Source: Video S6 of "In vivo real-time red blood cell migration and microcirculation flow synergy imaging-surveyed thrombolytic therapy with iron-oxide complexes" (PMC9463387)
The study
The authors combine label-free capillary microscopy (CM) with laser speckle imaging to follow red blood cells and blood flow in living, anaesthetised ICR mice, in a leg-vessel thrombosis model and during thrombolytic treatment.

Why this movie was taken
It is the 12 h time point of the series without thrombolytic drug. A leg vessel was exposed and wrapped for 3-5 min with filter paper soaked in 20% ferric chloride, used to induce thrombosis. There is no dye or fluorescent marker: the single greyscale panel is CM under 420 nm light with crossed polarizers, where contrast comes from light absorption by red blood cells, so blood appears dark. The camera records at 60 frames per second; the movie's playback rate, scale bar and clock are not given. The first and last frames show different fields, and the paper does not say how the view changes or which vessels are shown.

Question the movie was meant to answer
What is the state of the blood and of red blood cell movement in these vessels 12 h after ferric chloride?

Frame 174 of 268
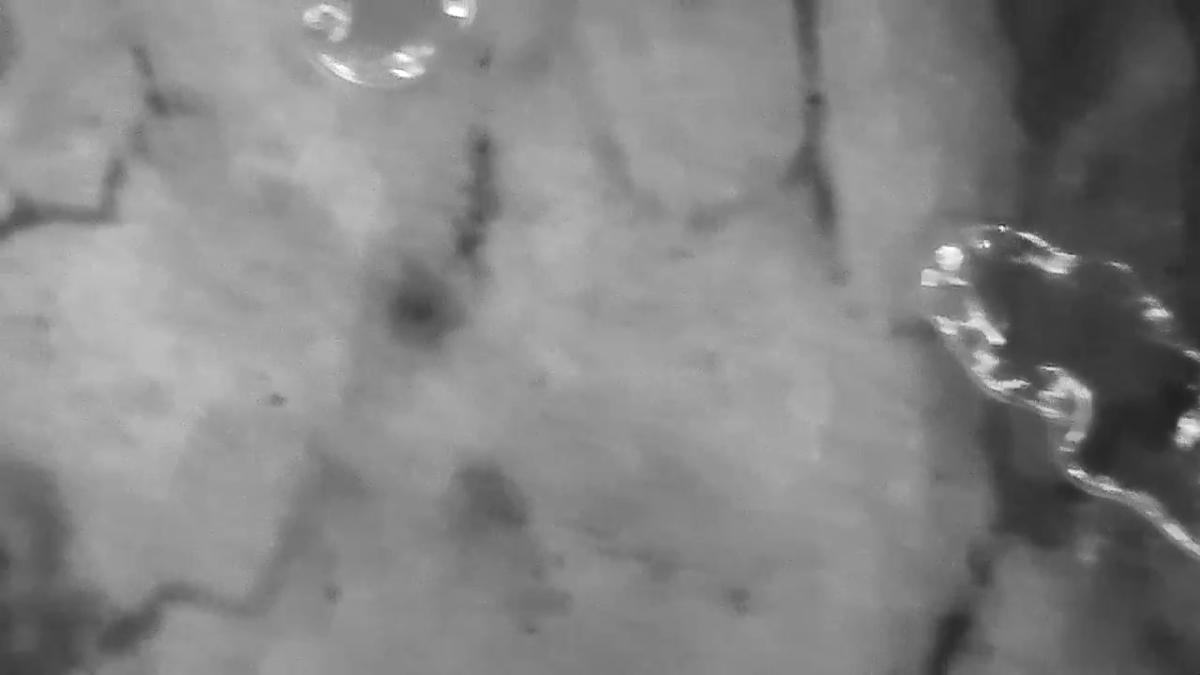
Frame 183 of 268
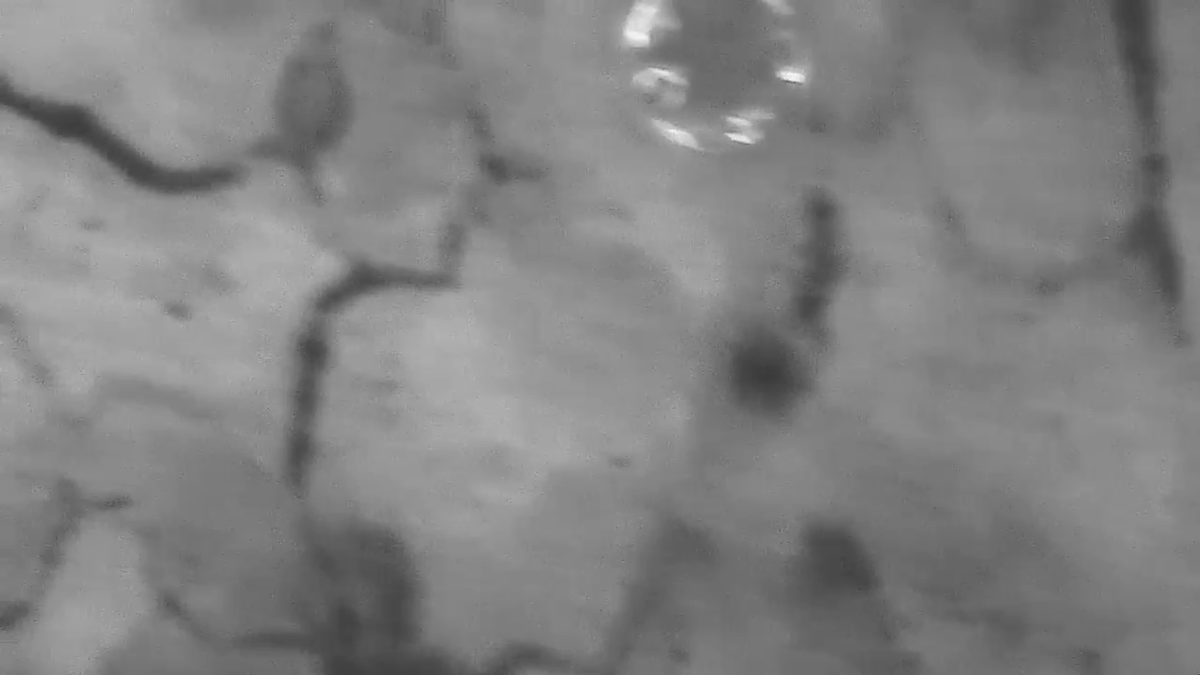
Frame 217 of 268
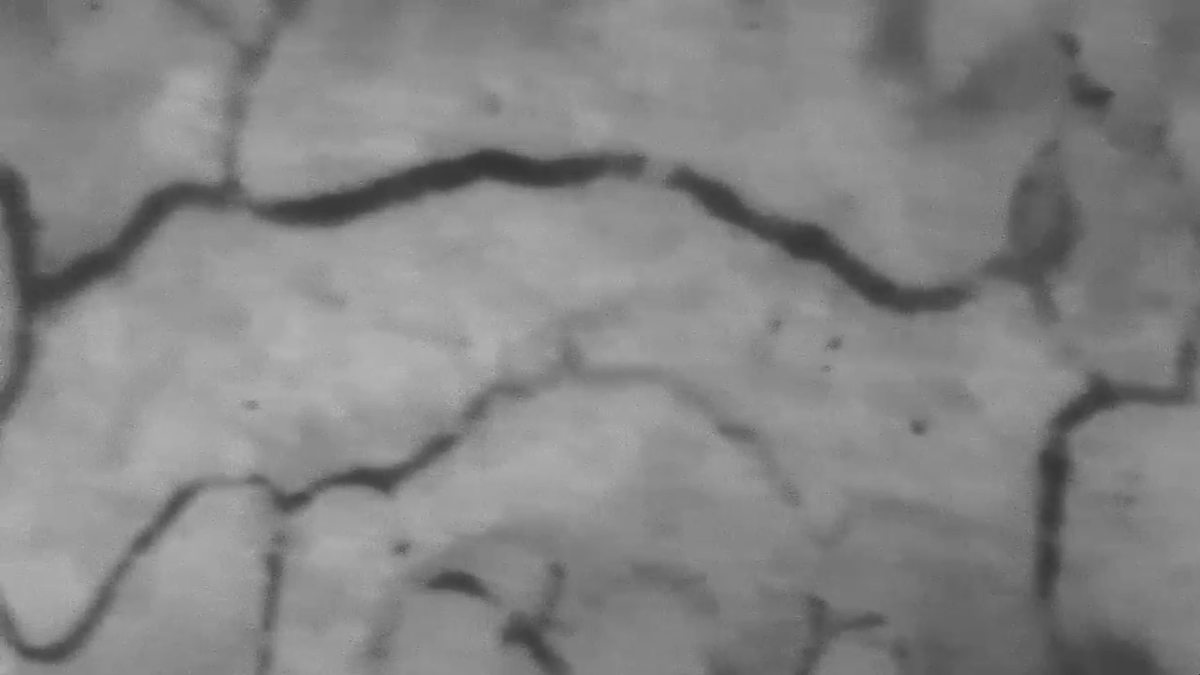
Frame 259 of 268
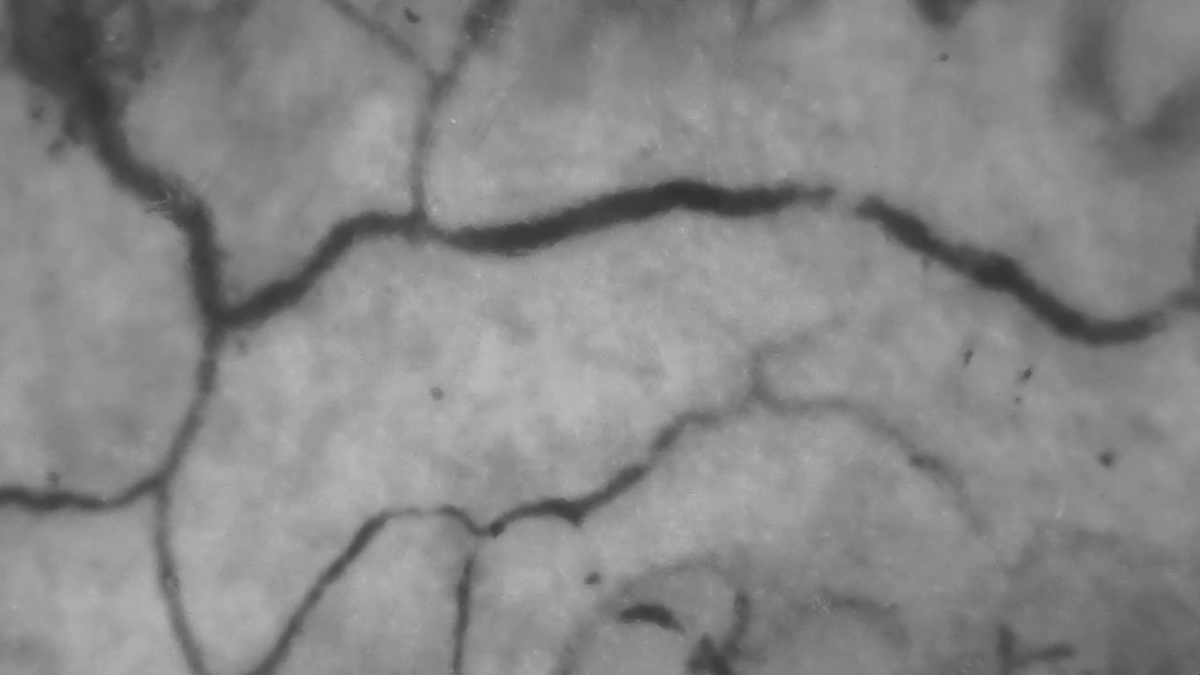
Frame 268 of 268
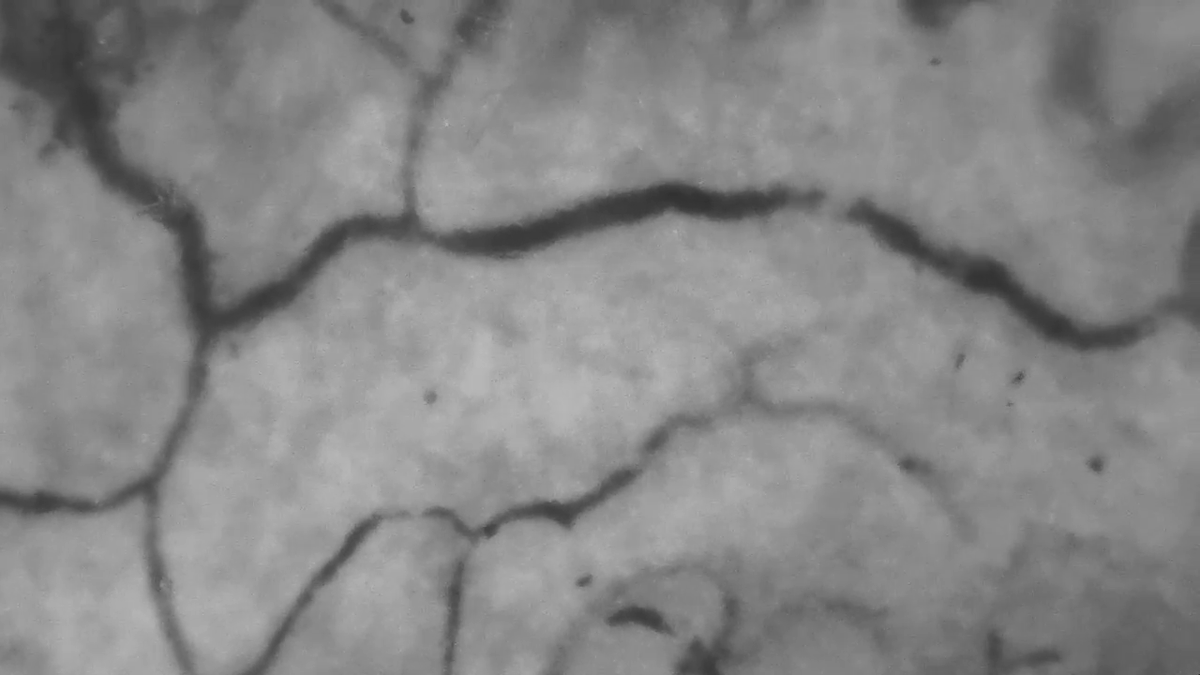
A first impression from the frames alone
Red cells shuttle back and forth in one open fine channel and then nearly stop, while the adjoining thick vessel stays fixed. Seen: a pale gap moves about two vessel widths away from the Y-junction while the field slides, then turns back as the tissue settles. The limb beyond is dashed at frames 222-229 and nearly continuous by frame 237. Later gaps travel toward the Y-junction, slow, and nearly halt by frame 268, while the thick vessel's break and outline do not change. Inference: this lumen holds mobile, unclotted blood with little sustained driving pressure, and tissue stretch or release may pump it. If so, apparent red cell movement in such recordings could be mistaken for surviving perfusion or for the start of reperfusion. Alternatives are weak residual flow reversing around a blockage, or respiration.

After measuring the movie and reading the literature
Blood reverses in one fine vessel; cause untested
In one recording made twelve hours after a clot-inducing injury, red cells in one of seven fine vessel limbs slid one way, turned back and turned again within about 50 frames, close in time to movements of the imaged tissue, but whether handling, breathing or weak leftover flow moved them was not tested.

The cause of this movement is untested. Deciding it needs a long recording with a fixed stage, breathing and ECG traces, and a deliberate stage step; none is in these files. The timing test I could run did not support tight coupling to tissue strain: six of seven lags fell inside a circular-shift null.

What is seen is narrower than first written. Twelve hours after ferric chloride, gaps between red cells travel in 3 of 7 fine limbs of the last network, in one movie. Only 1 of 7 shows a full back-and-forth. There, a pale gap in a 16-20 px wide limb moves 34 px away from the Y-junction by frame 236 and returns to 47 px by 247; a later gap runs toward the Y until 265. It does not then stop: it turns again and leaves the Y at 3.7 px/frame to the end. The thick vessel and limbs C, U and M stay put in the same registration, so this is not focus or alignment. That lumen holds mobile cells beside a column with no visible movement.

Handling is my leading inference, at about 50%. Tissue strain bottomed at about -1.5% at frames 228-229; the dashed limb started toward its junction at 230; one free particle outside any visible vessel reversed near 232. The Methods describe glass and glycerol contact.

Much speaks against it. The main limb turned 7 frames after the strain minimum. Its second turn began at frame 266, just before the tissue jump at 267-268, and tissue then moved in the opposite image direction although the gap again moved away. The particle stopped by 256 while the lumen moved on. Earlier limbs, frames 180-214, showed no moving gap by eye although the field was sliding. Weak collateral flow (25%) and a breath (15%) remain open: there is one cycle and no clock.

None of the five other untreated movies shows a fine network that could test it.

The paper reports complete blockage and near-zero speed at 12 h and does not mention reversal. I opened Figs 2 and 3, the text and the supplement; Figs 1, 4 and 5, Scheme 1 and the graphical abstract remained unopened. The nearest opened paper, PMC4722634, already lists probe movement, stop-start and reversed flow as pressure artefacts. What remains is one measured case in a thrombosed mouse leg, useful mainly as a caution.

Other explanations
Weak residual or collateral flow reversing around a blockage, about 25%. For: A, B and D all move toward their junctions while tissue is nearly still (about f237-256), which needs no handling. Against: A had just flowed the other way and turned again at f265-268. Untested: no long stationary recording.

Respiration, about 15%. For: one cycle of about 50 frames would fit breathing at 60 fps, and breathing could move tissue and blood together. Against: the slide of the field before f232 is far larger than the later tissue movement. Untested: one cycle, no clock, no trace.

Heartbeat as cause of the reversal, under 3%. Smoothed gap speed has peaks at f243, f251 and f258, every 7-8 frames, about 8 Hz if playback is native; peaks lie near tissue jumps and cannot be separated from them.

Focus or registration artefact, under 3%. Limbs C and M and the thick vessel stay put in the same registration.

Some mixture or another cause takes the rest.

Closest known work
Nearest, opened: PMC4722634. Its image-quality score for the same optical family marks as unacceptable 'obvious pressure artefacts associated with probe movement, and/or flow that starts and stops, reversal of flow'. Same: reversal and stop-start, listed with probe movement. Different: human sublingual, perfused tissue, no thrombosis, no tracking. Left as new: one tracked double reversal in one fine limb of a thrombosed mouse leg, with tissue strain and a free particle measured beside it; the cause is not new and not tested.

PMC4748457 (opened): pressure artefacts disturb small-vessel flow and threaten validity most; no occluded bed.

PMC2915944 (opened): force needed to stop or slow venular flow under an SDF probe; stopping, not reversal.

PMC8795216 (search opening only, not opened): flow in both directions distal to an occluded artery in stroke; nearest hit for the residual-flow rival.

PMC9270315 (search opening only, not opened): modelled self-sustained network oscillations.

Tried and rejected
Focus or registration error: rejected.
Motion in a single channel only: rejected, 3 of 7 fine limbs move; but shuttling in all three: also rejected, 1 of 7.
Progressive stop by f268: rejected; second turn at f265-268.
Tight coupling of gap speed to strain rate: not supported. Rho by lag 0, 2, 4, 6, 8, 10, 12: -0.17, -0.45, -0.56, -0.57, -0.60, -0.70, -0.65; null lower limits -0.62, -0.62, -0.64, -0.68, -0.61, -0.60, -0.72. Only lag 10 passes, uncorrected for seven lags. Unsmoothed lag-0 value -0.28, p 0.07.
Free particle as a copy of lumen motion: rejected; it shares the first turn only (vy rho 0.32, vx rho 0.47 unsmoothed; 0.53 smoothed, inside null).
Same effect in limbs of frames 180-214: no moving gap by eye in registered crops, no quantitative test. Since the field was sliding there too, this weighs mildly against handling as a sufficient cause.

